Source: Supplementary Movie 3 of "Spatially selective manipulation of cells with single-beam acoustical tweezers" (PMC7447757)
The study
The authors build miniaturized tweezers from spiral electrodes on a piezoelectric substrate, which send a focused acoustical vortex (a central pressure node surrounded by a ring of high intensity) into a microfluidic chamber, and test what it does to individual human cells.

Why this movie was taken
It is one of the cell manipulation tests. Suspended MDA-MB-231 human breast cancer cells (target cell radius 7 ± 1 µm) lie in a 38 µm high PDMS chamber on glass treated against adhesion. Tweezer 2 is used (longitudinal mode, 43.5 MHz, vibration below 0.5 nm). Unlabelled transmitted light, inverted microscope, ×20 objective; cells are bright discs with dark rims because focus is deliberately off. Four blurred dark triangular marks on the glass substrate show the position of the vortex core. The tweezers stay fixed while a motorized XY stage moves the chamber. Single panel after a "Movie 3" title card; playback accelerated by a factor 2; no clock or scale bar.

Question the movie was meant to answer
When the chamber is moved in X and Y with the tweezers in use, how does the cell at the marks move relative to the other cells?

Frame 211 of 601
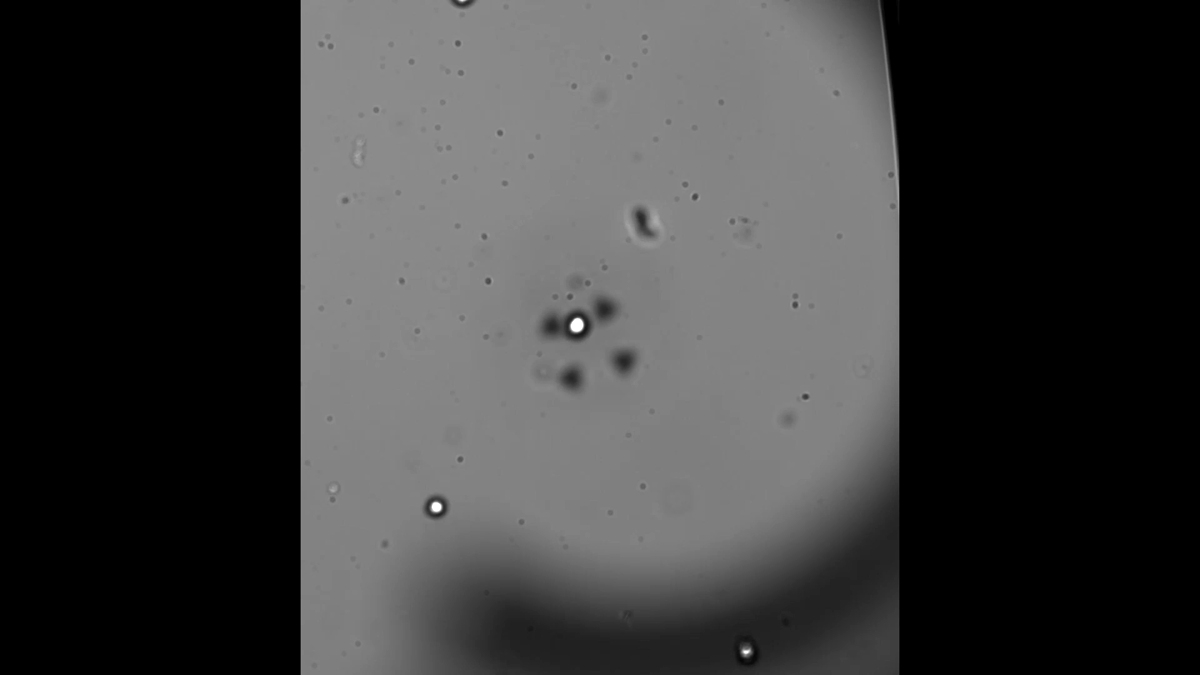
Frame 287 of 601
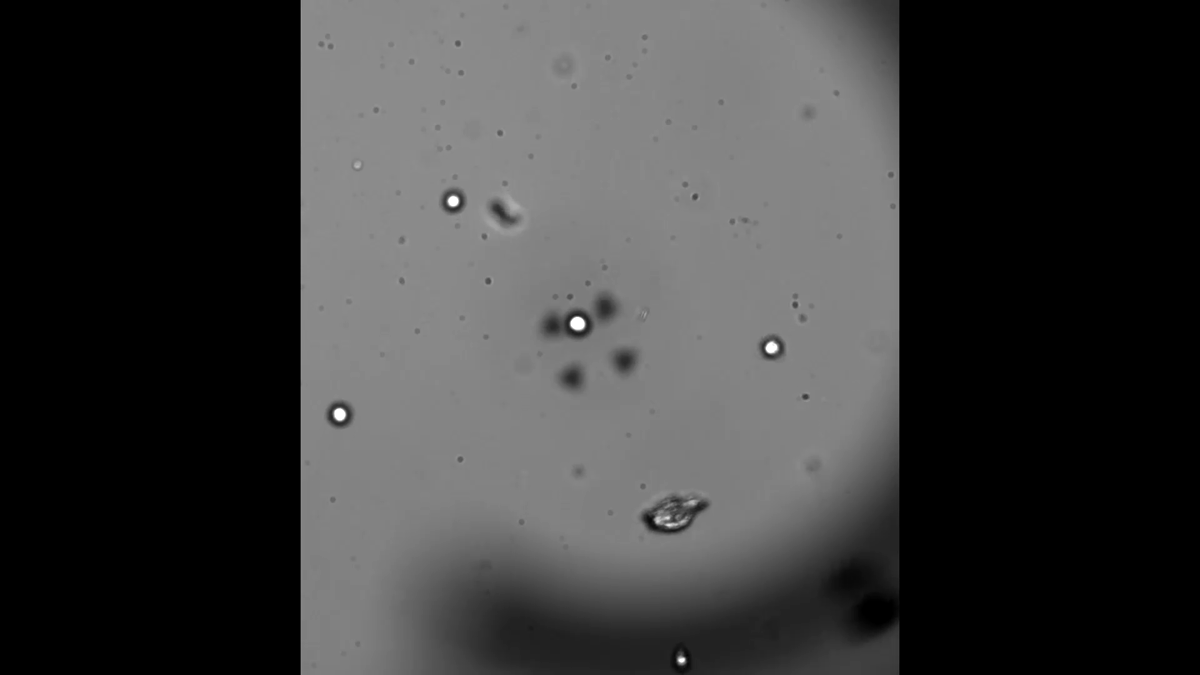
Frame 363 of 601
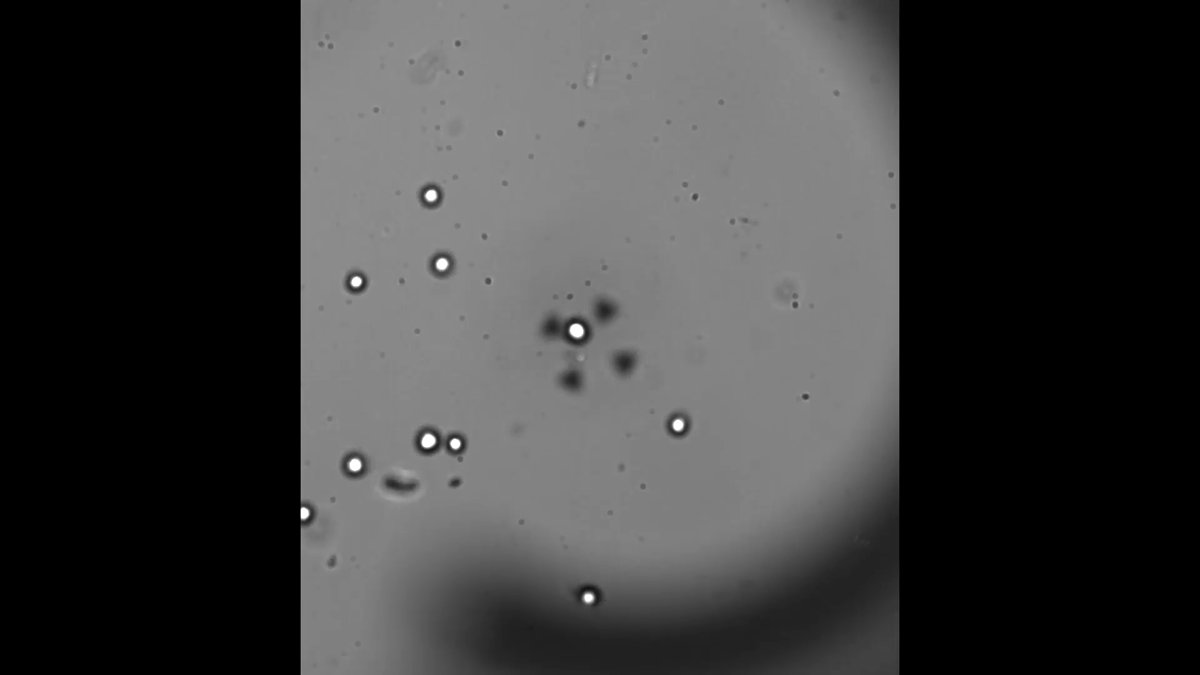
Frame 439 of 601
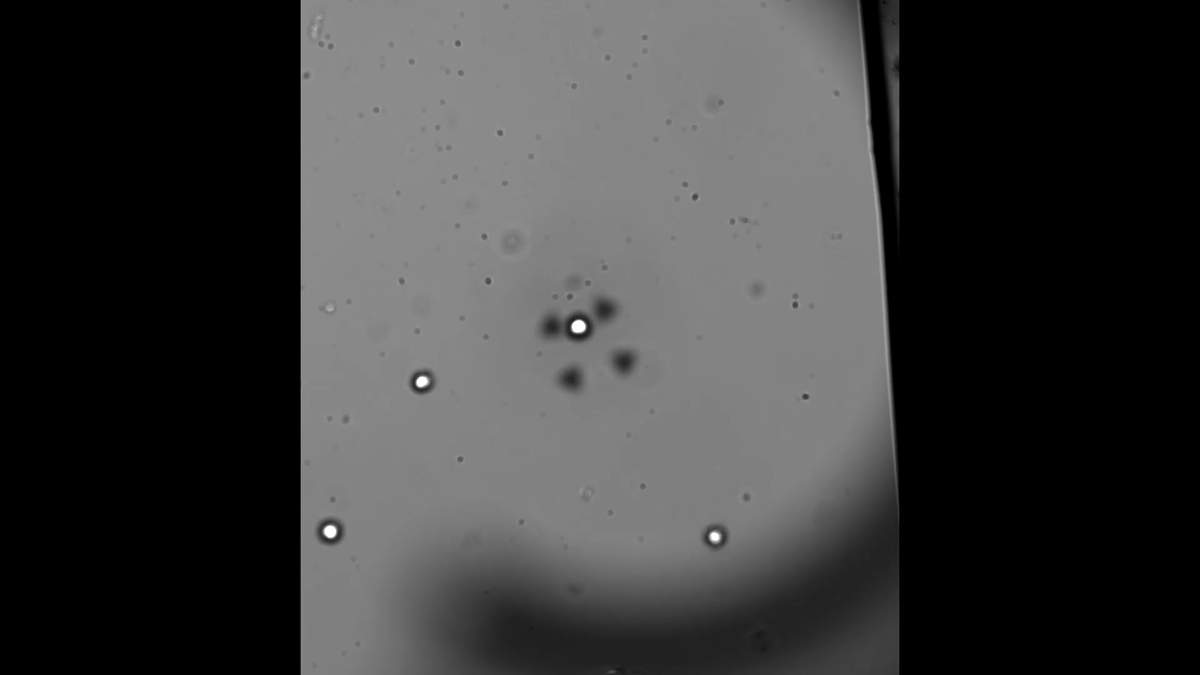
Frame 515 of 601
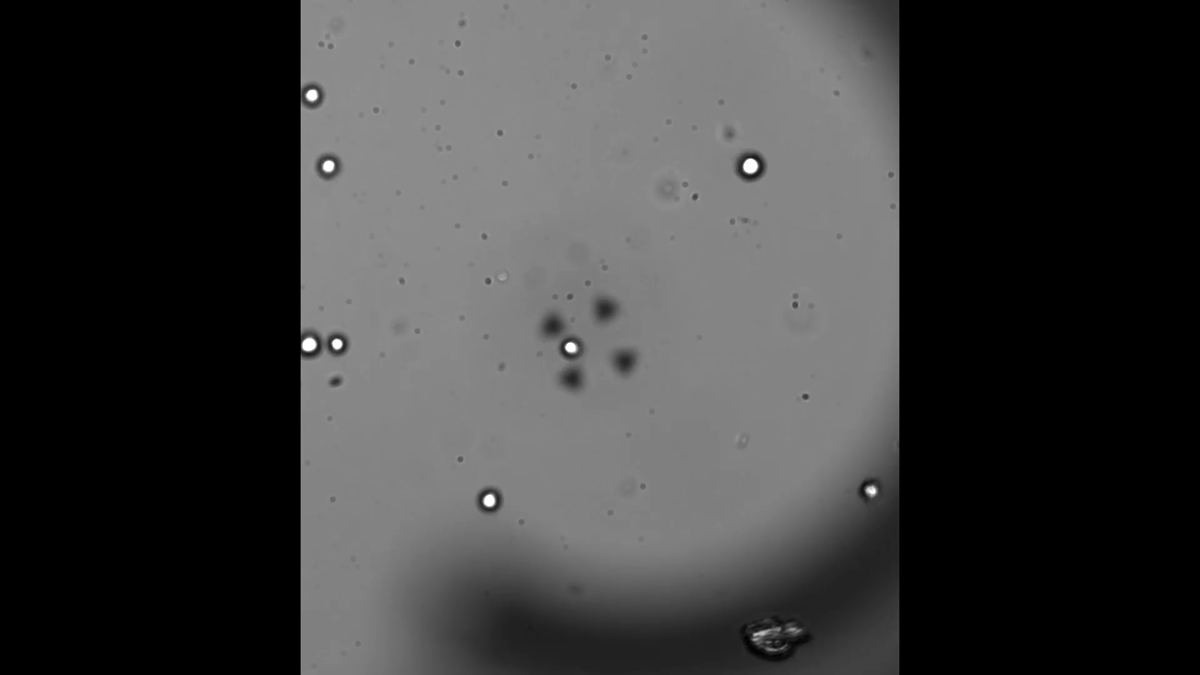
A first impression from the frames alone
A faint satellite body appears held beside the first trapped cell and then leaves with it. Seen in frames: a dim, out-of-focus body lies about one and a half diameters from the first held cell at 211-242. A similar body lies on other sides of the cell at 344-413. At 430-464 it stays in one place beside the cell while free cells move several diameters past. At 481 the released cell has a dark lobe at its rim. From 498 to 601 a faint body travels with the released cell, first separating by up to nearly two diameters and then coming closer. The notes treat the trap as holding one object and do not mention it. Inference: a small particle or cell fragment may be held in a secondary ring, in streaming around the core, or at another height. From 344 to 464 its positions also suggest it goes around the cell. The trap would then be selective among cells without holding only one object. That these sightings are one body is not proven, because it is faint and sampled sparsely.

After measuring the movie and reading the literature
Acoustic tweezer holds a second, orbiting speck
In one of two trapped cells in this movie, a speck a few micrometres wide stays about 30 micrometres from the held cell, circles it about three times while the chamber slides past, then ends up against the cell just before both leave the trap.

First, what is missing. The cause was never tested, and the measurement meant to confirm a repeat in Movie 6 failed. What follows rests on one body beside one of two held cells.

That body is real. After background subtraction a blurred dark spot lies beside the first trapped cell in 98% of 130 decoded frames from 211 to 469, and in 0 of 12 frames with the trap empty. The second held cell is a weaker control: 17-29% of 41 frames pass the threshold, which I put down to passing specks and residue without checking each.

The body is held. Free cells move about 1350 px, roughly 1.1 mm, while it stays on a circle of about 37 px, or 30 um by the scale of Fig. 3b. Specks that are not held drift with the chamber.

It also goes round. It drifts slowly, swings clockwise when the stage turns, parks below the cell, makes about three clockwise turns between 325 and 381, creeps back, flips to the top at 415-417 and stays there through a stage reversal. Some positions were filled in from a candidate list where the tracker failed. The reversal, and the fact that the same downward stage motion goes with orbiting once and parking once, count against a simple vortex drive.

At 471-473 it moves onto the cell rim, just before the cell leaves the core. The two travel on together, and the spot turns from blurred to sharp, probably a change of height. Whether the sound was changed at that moment is unknown.

The first reader's 'secondary ring' is unlikely, since 30 um lies inside the first ring of about 40 um, though that ring was measured on another device. The paper's force model would pull a cell-like particle there to the centre. Streaming, negative acoustic contrast or a tether to the cell could each explain the hold, and the movie does not separate them.

Movie 6 part 1 shows a similar dark blob beside the held cell from about frame 299, by eye only. Movies 2 and 5 showed none in the frames checked, without a sensitivity test.

I found no mention in the text passages read, in Figs. 2 and 3, or in the Supplementary Information and peer review file. Particle rings and beam streaming are known. New is this one instance of debris riding along with a selectively held cell.

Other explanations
Subcases of the off-axis hold:
1. Streaming balancing inward radiation force: about 40%. For: small size, blurred height, rotation. Against: reversal; no tracers.
2. Negative-contrast object (such as a lipid droplet) on the pressure maximum: about 20%. For: radius up to about 37 um from the cell approaches 40 um. Against: material unknown.
3. Hold in a secondary ring, the first reader's idea: about 5%. Against: about 30 um is inside the first ring.
The remaining 5% of the hold is unspecified.
Outside it:
4. Tether to the cell (strand): about 15%. For: leaves with the cell, equally good circle in the cell frame, separation rises then falls. Against: no strand seen, sudden approach at 471-473.
5. Flow in the moving chamber alone: about 13%. For: several jumps fall at stage turns. Against: parked at 92 degrees with the stage moving up, down or almost still.
6. Unrelated specks or a fixed mark: about 2%. Against: empty-trap control and tracking.

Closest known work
Nearest opened: PMC6461452 (keyword passages), the same group's flat focused-vortex tweezers. Same: vortex trap; says secondary rings of cylindrical vortices can also trap particles. Different: in the passages read, no body held inside the first ring beside a trapped object and none orbiting.
PMC7354944 (opened, keyword passages): bubbles in a vortex beam, with beam-driven streaming that matters for small sizes. Different: no satellite.
PMC9221473 (opened, keyword passages): particle rings from streaming, radiation and centrifugal force in sessile droplets. Different: droplet-scale flow, no focused beam.
PMC11501139 (abstract only): ring traps and orbiting in optical vortices.
From memory, untested: orbital motion of particles in acoustic vortices is known.
Left as new: co-transport of one off-axis speck with a selectively held cell, with orbiting, parking and reversal, in one recording.

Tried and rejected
Fixed mark: rejected by the empty-trap control. Passing specks as the whole explanation: they move with the stage. Lab-fixed rather than cell-centred circle: dropped, residuals equal, 2.61 and 2.61 px. Simple downstream drag: angles do not follow stage velocity. Movie 5 dark bodies as satellites: they appear to drift through (by eye). Automatic tracking failed at 351-363 (residue near -170 degrees), and its free-particle profile fell on the cell rim; both were replaced. The 16 px distance at 473 reported earlier is a search floor and is withdrawn as a measurement. Movie 6 track: error. Frame rate not read, so rates are per file frame; only every second frame decoded, so the direction of the 415-417 jump is inferred. Near-duplicate frames 557-565 fall after the event.

